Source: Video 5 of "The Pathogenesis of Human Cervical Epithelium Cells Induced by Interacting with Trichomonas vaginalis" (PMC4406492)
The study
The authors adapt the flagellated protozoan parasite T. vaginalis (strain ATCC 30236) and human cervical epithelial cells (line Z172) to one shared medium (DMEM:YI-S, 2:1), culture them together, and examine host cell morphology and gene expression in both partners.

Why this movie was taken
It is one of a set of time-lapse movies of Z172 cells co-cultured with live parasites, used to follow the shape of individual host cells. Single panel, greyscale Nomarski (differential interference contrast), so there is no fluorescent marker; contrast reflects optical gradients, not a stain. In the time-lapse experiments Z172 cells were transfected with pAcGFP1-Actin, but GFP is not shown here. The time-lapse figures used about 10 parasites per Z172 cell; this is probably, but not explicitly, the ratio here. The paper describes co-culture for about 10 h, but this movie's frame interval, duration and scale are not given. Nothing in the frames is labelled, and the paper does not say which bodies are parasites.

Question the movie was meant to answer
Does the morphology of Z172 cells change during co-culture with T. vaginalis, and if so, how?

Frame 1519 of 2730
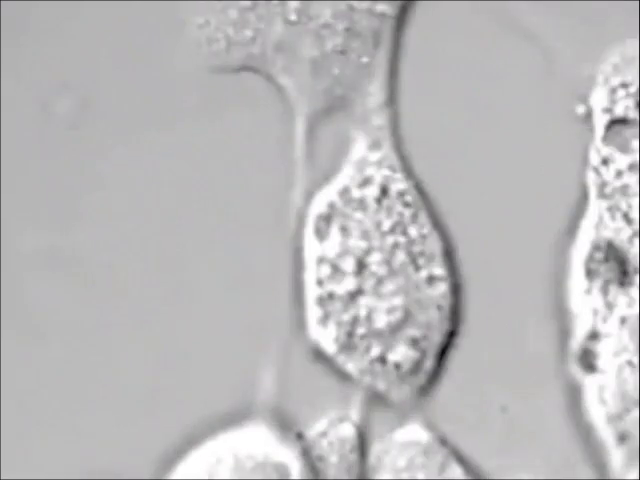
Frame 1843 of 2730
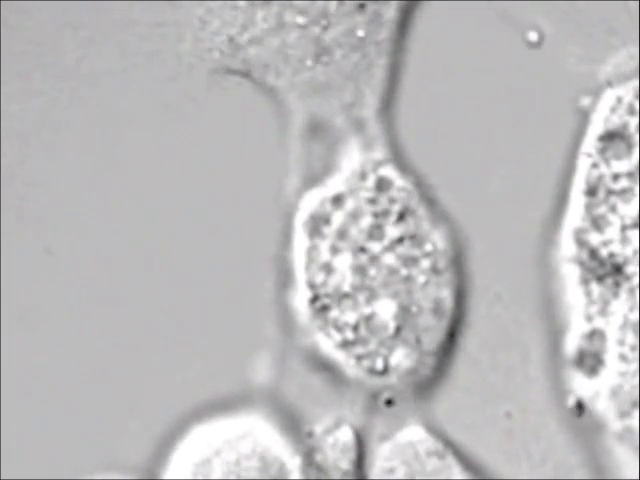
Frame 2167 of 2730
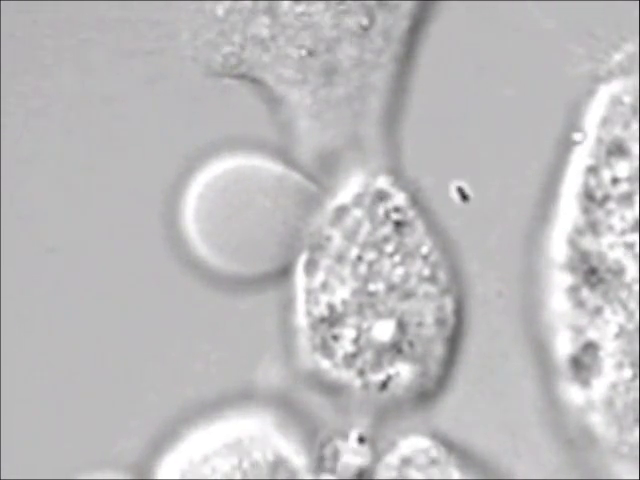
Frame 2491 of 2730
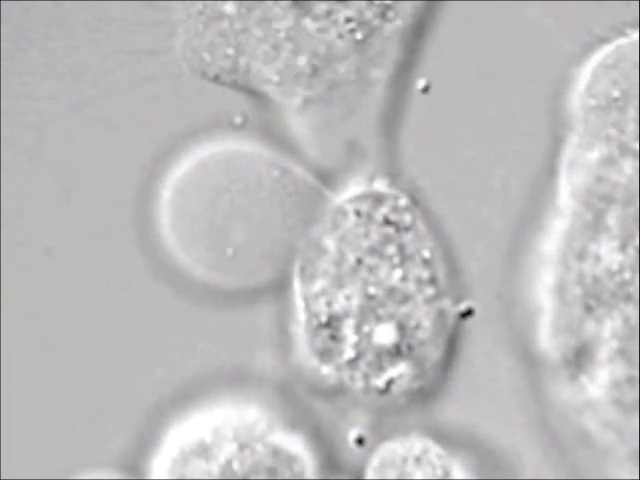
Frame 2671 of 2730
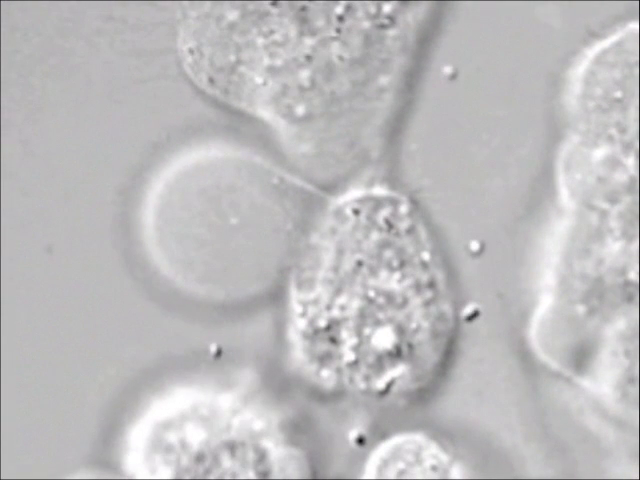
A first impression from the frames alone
The bleb stays inflated and keeps widening while the cell loses its label. Seen: the bleb stays smooth and round and spreads outward to the end, and the granular cell body barely shrinks. The notes record that label is lost from both compartments in the paired actin-GFP movie. Knowledge: holes large enough to pass a GFP-actin fusion should also dissipate the osmotic pressure that inflates a bleb, whereas small ion-permeable lesions cause swelling but retain protein. Inference: simple lysis by leakage, as I concluded earlier, sits awkwardly with continued growth. Possible resolutions are slow leakage through a few sites, protein breakdown inside the cell, dimming of GFP in an acidified cytosol, or a stiffened membrane that holds its shape without pressure.

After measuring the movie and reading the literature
Dying cell's bleb keeps swelling as glow fades
In one human cervical cell dying among Trichomonas parasites, a smooth bubble first swells while the cell's fluorescent actin signal is kept, then goes on widening more slowly while a modest part of that signal is lost, but most of the dramatic late blackout is bleaching and a display cut-off.

Untested first: no dye, dextran, z-stack, raw GFP or time base exists for this movie, so why label is lost cannot be decided. Everything below concerns one bleb on one cell.

The swelling is real. Circle fits give a radius of 59 px at frame 2166 and 79 px at 2671, round throughout, slowing but not stopping. The body stays 162 px wide, fixed edges soften only 12-20%, and the GFP outline of the bleb also moves outward. The bleb rim itself fades by about half, so the last few pixels are less secure.

The fading has three parts. First, bleaching: the joined neighbour and cells in S2 fall to about 75% between 2166 and 2491. Second, a display floor: below about grey 27 the bleb signal collapses to 5-6 within a few frames, so the black cell at the end is not an empty one. Third, a real remainder. Adding up all the GFP in body and bleb removes the effect of dilution. Corrected for bleaching, that total is flat within a few percent from 1871 to 2081, while the bleb radius doubles. It then falls 5-16% by 2251, before the floor interferes, and further after that, when floor and loss cannot be told apart. Dim pixels of matched brightness agree: 0.66-0.70 kept in this cell against 0.88-0.99 in S2 and S4 over 2166-2331. This went against my first reading, that bleaching and dilution were enough.

So the first reader's observation holds and the paradox shrinks to an order of events: inflation with protein retained, then slower inflation with modest loss. That is what oncosis would give if water and salt enter through small leaks first and larger ones open later; this is inference. Breakdown or acid quenching of the label would look the same. Wide-open lysis from the start is unlikely, because label was conserved during the fastest growth.

The nearest paper I opened reports swelling before rupture in pyroptotic macrophages and infers pores smaller than proteins. The source paper shows this cell with its early bleb in Fig 4 and calls it 'necrosis (oncosis)', with no later growth or label measurement. Medium, conditioned-medium and inactivated-parasite controls show no such giant bleb at their resolution. No other movie repeats it (0 of 4), and all are crops of one field. The apoptotic cell in S3/S4 makes balloons but keeps about 86% of its raw GFP, one cell only.

This is a modest new case of a known kind of cell death, not a puzzle.

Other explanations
A. The later loss is leakage of the GFP fusion through a few or slowly widening lesions while the bleb stays pressurised: 0.45. For: order of events. Against: route not seen; no release into the medium visible.
B. The later loss is protein breakdown or acid quenching inside the cell: 0.2. Not testable here.
C. Fading is wholly bleaching, dilution and display floor: 0.15. For: the floor, near-equal grey falls in several cells. Against: total-label and matched-pixel tests.
D. Wide-open lysis from bleb birth: 0.05. Against: label conserved over 1871-2081, continued round growth.
E. Stiff membrane holding shape without pressure: 0.05. It could keep a shape but not enlarge it.
F. Widening is only focus or zoom: 0.05; part of the last few px: 0.3. Against: flat body width, fixed edges down only 12-20%, GFP edge outward. For: the rim itself fades by about half.
A, B and C compete to explain the fading, D-F concern the bleb, so the figures do not sum to 1.

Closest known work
Nearest opened: PMC6294780 (passages). Pyroptotic macrophages swell osmotically before rupture; dyes enter in order of size; the authors infer early pores too small for proteins. Same: swelling with protein retained, then permeability, and the same argument that protein-sized holes would not give swelling. Different: trigger, cell type, dyes and volumes measured, minutes before sudden rupture rather than growth alongside gradual fading.
PMC4406492 (source, opened): same cell, early bleb, named oncosis; no later growth or label measurement.
Search abstracts only, not opened: PMC3720895 (electroporated cells swell because pore-impermeable solutes draw in water, then rupture); PMC3513597 (sodium-driven oncosis and blebbing); PMC10657445 (NINJ1 permeabilises the membrane after swelling).
What is left as new: one Trichomonas-exposed cell in which a bleb's radius and total label are followed together. Two parasite searches listed nothing like it, which is a limited search.

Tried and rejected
Global drift or rescaling as the cause of growth (body width flat). Splice (precedes the bleb). Final GFP blackness as a true zero (floor). Dilution plus bleaching as the whole explanation: held in my first version, narrowed after the total-label test went against it. Rim fading as proof of dilution: not used, since out-of-plane rise of the bleb could cause it. DIC-GFP registration is unstable (scale 0.68-0.80), so GFP regions were set in GFP coordinates. Slope-intercept pixel regression was mixed because cells move. In a check the printed 'bleb rim' column is the fit residual, and the row shift used the wrong column (an error of a few px); rim values are taken from a check instead.

